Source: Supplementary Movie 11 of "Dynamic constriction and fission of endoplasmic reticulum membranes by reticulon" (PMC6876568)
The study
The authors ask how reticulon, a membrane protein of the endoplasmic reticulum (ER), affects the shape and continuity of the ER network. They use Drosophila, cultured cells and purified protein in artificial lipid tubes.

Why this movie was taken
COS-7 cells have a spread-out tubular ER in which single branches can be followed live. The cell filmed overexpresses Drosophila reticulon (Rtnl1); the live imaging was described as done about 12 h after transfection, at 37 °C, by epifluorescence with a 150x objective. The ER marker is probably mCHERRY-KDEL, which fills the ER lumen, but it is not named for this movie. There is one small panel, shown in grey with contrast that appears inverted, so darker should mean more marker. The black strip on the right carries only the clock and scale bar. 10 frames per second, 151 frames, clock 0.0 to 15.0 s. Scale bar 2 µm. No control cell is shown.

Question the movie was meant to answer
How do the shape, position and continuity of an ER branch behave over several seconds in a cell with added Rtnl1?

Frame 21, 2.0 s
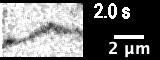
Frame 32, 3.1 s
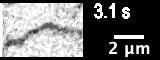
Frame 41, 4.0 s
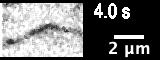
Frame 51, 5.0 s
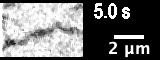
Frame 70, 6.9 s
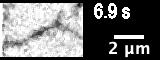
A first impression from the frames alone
The break has a precursor of about 9 s: one site loses marker steadily while its neighbour keeps or gains it. Seen: the step falls from about three quarters of its early marker near 3 s to about 40% at 9-10 s, then to background at 10.9 s. The adjacent oblique stretch does not dim and becomes a dense, well-bounded rod by 9.0 s. Bleaching would not spare the neighbour. Inference: if the marker is lumenal, content is pushed out of a narrowing tube into the adjoining segment, so the branch separates into thin and thick domains before it cuts. That suggests a slow, seconds-long approach to scission rather than a sudden snap, and the site could be predicted in advance. Local Rtnl1 enrichment is one possible cause; slow stretching at a bend or a local tilt out of focus are others.

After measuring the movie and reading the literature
Membrane branch thins for seconds before snapping
In one filmed break of a thin cell-membrane tube, one spot lost about two thirds of its marker over some nine seconds and was then cut there, while another stretch lost about half and recovered without visibly breaking.

What cannot be tested comes first. This is one break in one cell, with a single, unnamed and probably lumenal marker, no imaged Rtnl1, no depth and no control movie. In the only other movie where a slow approach could be tested, it was absent: in Movie 9 the weakest link fluctuated for about 14 s and then collapsed within about 2 s. Movie 10 starts too close to its break.

Seen: an ER branch breaks near 10.9 s, and the spot where it breaks fades for about nine seconds beforehand. By 8.8-10.3 s it holds 34% of its starting marker (CI 27-41%), the deepest loss anywhere along the branch. The fall starts near 1.5 s as the bend straightens, partly recovers around 5-6 s, then runs to background; gradual fits beat sudden steps. The dim spot hardly moves. Its profile loses height without widening, against simple defocus, and the steady neighbour rules out bleaching.

The reader's interpretation holds in part. The branch does separate into dim and bright stretches before the cut. But the lost marker does not mainly reappear next door: the neighbour gains only 13-19% of the loss, and from 2-3.4 s its gain is within error, although a clipped display makes the budget rough. Prediction of the site is mixed. By integrated marker the cut site is lowest in 5 of 9 seconds from 2 to 10 s, including the last three; by peak signal the right branch is dimmer from 5 to 9 s. That branch lost about half its marker and rose again from about 11 s, without parting in view. Released tension would explain this, but that is inference, and two results speak against a general version: the left stub also dimmed and did not refill, and the visible arc length never changed. A tilt of the right branch is not excluded.

The core phenomenon is in the source paper. It defines fission as starting with localized constriction of a stable branch, and Fig. 3d displays constriction before scission for Movie 9. Supplementary Fig. 2 contains only static and population data. What is left is the Movie 11 time course and the recovering stretch. Friction-driven scission of protein-coated tubes is the nearest mechanical precedent; lumenal minima in ER tubules are known, with a warning that they need not be constrictions.

Most likely (about 60%) this is gradual local constriction leading to scission, as the authors describe. A deciding test needs membrane and lumenal markers, tagged Rtnl1, controls, and many breaks compared with non-breaking sites on the same branches.

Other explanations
1. Bleaching: neighbour undimmed and right branch refills. Under 3% as main cause.
2. Tilt or defocus: width unchanged at the step and the cut opens there, but no z data; the right branch's slight widening (2.4 to 2.6 px) leaves this open there. About 12%.
3. Content pushed into the neighbour as the main route: gain is 13-19% of loss, and from 2-3.4 s the neighbour's gain is not distinguishable from zero. About 4%; clipping weakens the budget.
4. Sliding of a pre-existing thin segment or bulges: the dimmest point is nearly fixed. About 13%.
5. Loss of lumenal filling without membrane constriction, as PMC6742417 warns: not separable. About 8%.
6. Local Rtnl1 enrichment: untestable here; a possible cause within the leading reading, not an alternative.

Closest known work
PMC6876568 (opened; nearest): same movie; local constriction before scission reported and shown for Movie 9. Left as new: only the Movie 11 kinetics and the recovering, non-breaking stretch.
PMC5576516 (passages opened): friction-driven scission of BAR-coated tubes; stochastic, speed-dependent delay; different protein, not ER branches.
PMC6742417 (passages opened): lumenal maxima and minima in ER tubules, reticulon segregating from lumenal maxima; warns minima need not be constrictions; no scission in passages read.
PMC11643642 (passages opened): modelled tubule pinches, mean 2T about 0.2 s, much shorter.
PMC5021524 (passages opened): excess Rtn4a fragments ER, perhaps by breakage of narrow tubules; mid-tubule fission rare.
PMC9303997 (abstract only): friction-driven scission by ESCRT-III.

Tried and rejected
Step-change models (BIC). Transfer of content to the neighbour as main route. In-plane stretching of x 5-52 (constant arc length). My earlier statement that the right branch dimmed 'just as much' was narrowed: similar slope after 2 s, but smaller total loss. General refilling on tension release: right branch refills, left stub does not. The first automatic ridge jumped to the upper right branch at times after 7.5 s, so the right branch was re-measured on a forced trace, 1-s means and a fixed corridor. The weakest-link metric reads 10-17 in a blank area and finds the Movie 11 and Movie 9 gaps but not Movie 10's, so Movie 10 values are discarded.

